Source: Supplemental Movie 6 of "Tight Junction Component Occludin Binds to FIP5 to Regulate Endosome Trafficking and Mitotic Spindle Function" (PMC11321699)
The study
The authors examine what OCLN, a transmembrane protein of tight junctions and the plasma membrane, does in mouse mammary epithelium, including during cell division. They use mutant mice, organoids and the mouse mammary epithelial cell line HC11.

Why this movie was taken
It is one of two time-lapse recordings (this is #2) following tagged OCLN in a live mitotic HC11 cell; the text describes these cells as in prophase. No knockout or drug treatment is described for this recording. Green is OCLN tagged at its N-terminus with blue fluorescent protein (BFP-OCLN), shown in false colour. Red is microtubules, labelled with a live tubulin dye, marking the mitotic spindle. Chromosomes are not shown, and the centrosome has no marker of its own; in the related figure the authors place it at the spindle pole. Single panel; the printed clock runs from 0 to 4000 ms. About 21 of the 70 frames are distinct, so many are repeats. No scale bar is visible.

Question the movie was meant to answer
Where is OCLN in a mitotic cell, and does its position relative to the spindle change over time?

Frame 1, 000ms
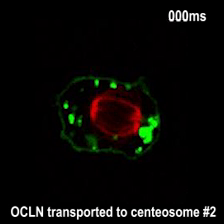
This HC11 mammary epithelial cell is in early mitosis, rebuilding its microtubules into a spindle while its occludin (OCLN) is split between the cell surface and internal compartments. OCLN spans the membrane four times and normally helps seal tight junctions, so it must travel in membrane, probably here as endocytic or secretory vesicles. In other animal cells, centrosomes anchor microtubule minus ends at the spindle poles, and dynein can carry vesicles toward them at roughly a micrometre per second, so even a four-second recording could catch a transport run.

The tubulin dye outlines a barrel with two dense ends, which I take to be the forming poles, around a dim interior probably occupied by chromosomes. That bipolar shape suggests late prophase or already prometaphase, though no chromosome or nuclear envelope marker settles it. BFP-OCLN traces the plasma membrane thinly and fills scattered puncta, several just beneath the cortex. Its largest pool is a lobed cluster between one pole and the nearby cortex, touching the pole's edge; the opposite pole has only smaller, separate puncta some distance away.

The cell therefore starts asymmetric. One frame cannot show whether this cluster arrived along microtubules, and it could also be a static endosomal or overexpression aggregate. The test is whether OCLN moves relative to the poles.

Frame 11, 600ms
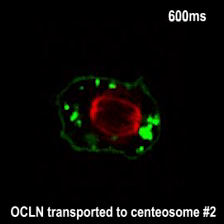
The cell's internal OCLN compartments are already moving while the spindle stays essentially fixed, so their shifts are real movements relative to the poles. Beyond the pole with fewer puncta, the largest OCLN body makes a short hop inward, almost all of it in the first 200 ms. It tilts so that its leading end points toward the spindle, then stalls. The hop covers nearly 4% of the cell's width, roughly 0.5–0.8 µm if the cell is 15–20 µm across, which implies about 3–4 µm/s. Dynein in living human cells averages about 1.2 µm/s (PMC13016606), so a motor-driven step is possible only if this one was unusually fast or the clock or assumed cell size is off. Tethered motion or tumbling could equally explain one step, and a wide gap to the pole remains.

At the opposite pole, the big cluster keeps its contact but rearranges: its lower lobe draws in and its upper part separates into two lobes, linked to the main mass by a thin neck. That weakens the static-aggregate idea and suits several tethered, probably endosomal, compartments. Net delivery to this pole is not evident, since the cluster's signal does not rise, and surface OCLN is largely unchanged.

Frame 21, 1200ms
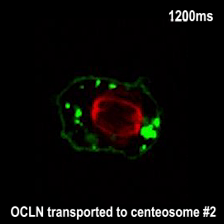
The cell again moves an OCLN compartment inward in a step, then loses part of the gain. Beyond the OCLN-poorer pole, the largest body hops once more in the first 200 ms, about 6% of the cell's width, and swings upright onto a faint punctum ahead of it. By 1200 ms roughly half of its approach is undone, because the body slips back slightly and the pole itself moves away. Its smaller neighbour does not follow inward and resolves into a brighter and a fainter spot. Two inward steps separated by a pause suit intermittent motor pulling better than free diffusion, but this hop is again fast for dynein and tethered tumbling remains possible.

After 800 ms the whole spindle shifts slightly toward the OCLN-rich side while the cortex behind it barely moves. The main OCLN mass there shifts the same way but further, spreading toward the cortex, so its pole-facing edge begins to draw back from the spindle. The two may be pulled by a common force or carried by cytoplasmic drift, but they do not move as one rigid unit. The cluster's inner upper lobe disappears, probably merging or leaving focus; a separate faint punctum overlapping the spindle's flank also fades out, which shows how readily compartments can leave this plane.

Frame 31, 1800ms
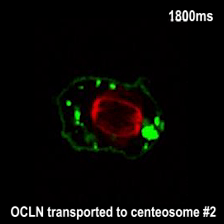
The cell reshuffles its OCLN compartments at both poles without bringing them closer to the spindle. At the OCLN-rich side, within the first 200 ms, the main mass rounds up and eases toward the cortex, opening a narrow dark gap between itself and the pole that lasts through 1800 ms. The gap is only about 2–3% of the cell's width, near the resolution limit, but the cluster is no longer pressed against the spindle. The upper cortical lobe separates from the mass, and a fainter body appears beside that lobe at the membrane. This could be endosomal fission, but compartments rolling through the focal plane would look much the same. Because the spindle hardly moves meanwhile, any tether between cluster and pole must have slack.

Beyond the OCLN-poorer pole, the largest body makes no third inward hop. It stretches and slides sideways toward its smaller neighbour, backing off slightly from the spindle. That fits a pause, a tug-of-war between dynein and outward kinesins, or tethered diffusion, and it weakens the case for sustained poleward transport. The outermost punctum drifts mainly parallel to the cortex, while surface OCLN stays stable.

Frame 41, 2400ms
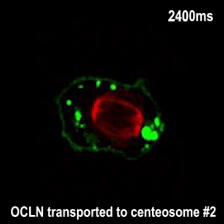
The cell partly divides its main OCLN mass beside the pole rather than adding to it. A notch deepens into the rounded mass and outlines two lobes, one facing the spindle pole and one facing the cortex, which stay joined along most of their depth. From the mass's upper edge a small bud rises by about 2200 ms, then separates as a faint punctum between the mass and the cortical lobe. This ordered bud-then-gap sequence supports several clustered endosomal compartments, perhaps undergoing fission, though overlapping vesicles sliding apart would look similar. The narrow gap to the pole persists and the cluster's signal does not rise. The spindle drifts slightly sideways without carrying the mass along, so the OCLN is kept near this pole rather than fixed to it or newly delivered.

Beyond the OCLN-poorer pole, the largest body tilts and edges back slightly toward the spindle, recovering little of its earlier retreat. Of its two small neighbours, the one nearer the spindle brightens while the other dims; cargo exchange is possible, but a focus change is simpler. None reaches the pole, and surface OCLN stays stable.

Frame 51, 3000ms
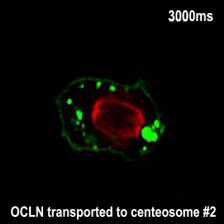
The cell does not complete the division of its main OCLN mass. The cleft between the pole-side and cortical lobes is still deep at 2600 ms but partly fills by 3000 ms, so fission of those two lobes now looks unlikely. Clustered compartments jostling together fit better, although refusion cannot be excluded. The separate cortical lobe rounds up and settles closer to the mass as the punctum between them brightens, while a punctum on the cluster's other flank brightens and slips gradually away along the cortex, so not all nearby cargo is being drawn to the pole.

The whole spindle slides slightly sideways, across its pole-to-pole axis, by about 1% of the cell's width, both poles together. The surrounding cortex does not follow in step, so this is a small movement of the spindle within the cell. Late on, the tubulin edge beside the cluster also comes to a blunt point toward the cortex. This may be local microtubule rearrangement around the cluster, though a focal change is possible.

Beyond the OCLN-poorer pole, the largest body edges slightly inward again. Faint puncta appear in a file running from its neighbours toward the cortex, perhaps vesicles on an astral microtubule, but no track is resolved. None reaches that pole.

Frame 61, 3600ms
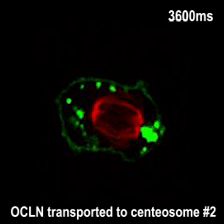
The cell brings its main OCLN mass back into contact with the spindle pole while remodelling it. From about 3200 ms the rounded pole-side lobe turns angular and extends a corner to the pole's edge, closing the narrow gap there by 3400–3600 ms. Its upper side closes on the cortical lobe, taking up the faint punctum between them. Because the regions merge and separate within seconds, the mass behaves like a loose cluster of probably endosomal compartments held near the centrosome, although their fusion is unproven. The renewed contact is a spread of material already there, not arrival of a new compartment. The neighbouring tubulin bulge recedes by 3600 ms, so it was a transient deformation or focus change rather than lasting microtubule growth.

Beyond the OCLN-poorer pole, the largest body tilts and edges inward, mainly after 3400 ms, leaving a fainter punctum on its outer side. A short dynein-driven step is possible, but rotation could explain much of so small a move. Its small neighbours dim or slip outward, so the file of puncta shows no shared poleward flow. A wide gap to that pole remains.

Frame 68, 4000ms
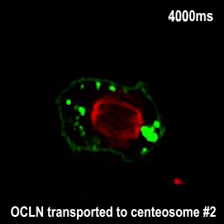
The cell ends the recording by moving one OCLN compartment nearer the OCLN-poorer pole, but without delivering it. The largest body there shifts mostly within the first 200 ms, and more alongside the pole than toward it, leaving its faint outer punctum behind. Because that punctum stays put, this is not bulk cytoplasmic drift. A dynein step along a slanting astral microtubule is possible, as is tethered motion. Its small neighbours sharpen into a broken file but still do not flow poleward, and one punctum beneath the cortex stretches inward without leaving.

At the other pole, the main cluster smooths its outline and keeps its renewed contact with a nearly still spindle, without growing brighter. That fits loose retention near the centrosome.

Over four seconds, OCLN is held at the surface, in mobile compartments and in a cluster beside one pole from the start, whose contact with the spindle lapsed and then returned. Its position relative to the spindle does change, with intermittent net approach on the poorer side. That is compatible with transport to the centrosome, but no arrival is seen.

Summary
This mitotic HC11 cell keeps a bipolar spindle that drifts only 3–4% of the cell's width, while its occludin (OCLN), an integral membrane protein, sits in three pools: the plasma membrane, scattered puncta and a large cluster beside one pole. The puncta and cluster are probably endosomal or secretory membranes, which in other cells dynein can carry toward centrosomes.

The cluster touches its pole at 000 ms, so its arrival was not recorded. It draws back across a narrow gap by 1400 ms, is partly cleft by 2400 ms, then spreads into contact again by 3600 ms. Its signal does not rise. It behaves like a loose group of compartments kept near the pole, not fixed to it.

Beyond the OCLN-poorer pole, the largest compartment hops inward at the start and again by 800 ms, loses part of that gain by 1800 ms, then edges inward to 4000 ms. It closes about half the gap, while nearby puncta show no shared inward flow. Surface OCLN stays largely stable. The cell therefore combines loose retention at one pole with intermittent approach to the other.

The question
Partly. OCLN lies at the plasma membrane, in cytoplasmic puncta and in a cluster beside one spindle pole, in every frame from 000 to 4000 ms. Its position relative to the spindle does change: one compartment makes net progress toward the OCLN-poorer pole, moving about three times as far as the spindle drifts, and the cluster parts from its pole and rejoins it. The 1200 to 2400 ms frames show the compartment slipping back and pausing.

Nothing visibly reaches the poorer pole, and no new compartment joins the other. The caption's "transported to centrosome" is thus compatible with this movie but unproven by it. The companion recording (#1) is stronger: there, one OCLN body leaves the cell periphery, elongates along its path and touches the spindle's edge within about 600 ms, then stays. In neither is a track resolved or the centrosome marked. Elsewhere OCLN has been found at mitotic centrosomes of mouse neural progenitors and with NuMA at spindle poles of human stem cells (PMC6890460), so the destination is plausible.

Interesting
1. The poles hold unequal OCLN throughout. This could reflect older versus younger centrosomes, since recycling endosomes can bind mother-centriole appendages (PMC8061701), or where cargo lay before mitosis. I am confident of the asymmetry in this plane, but not of its cause. Volume imaging with centrin and a mother-centriole marker such as ODF2, across many cells, would test it.

2. The approaching compartment moves in hops separated by pauses. If the cell is 15–20 µm across, the two largest imply about 3–6 µm/s, against a dynein average near 1.2 µm/s in living human cells (PMC13016606). The body in recording #1 is at least as fast on the same assumption, so a wrong clock or size, several motors, or tension release all need considering. Confidence is moderate for the hops, low for the motor. Calibrated, faster 3D tracking with acute dynein inhibition or nocodazole would help.

3. The cluster's lobes part and rejoin within seconds and its contact with the pole lapses and returns. RAB5 endosomes cluster around poles in prophase in other cells and later disperse (PMC6163544), so it may be an endosomal hub, or an overexpression product. Confidence is moderate for loose clustering, low for identity. Rab11 and Rab5 co-imaging, photobleaching and endogenous OCLN tagging would discriminate.

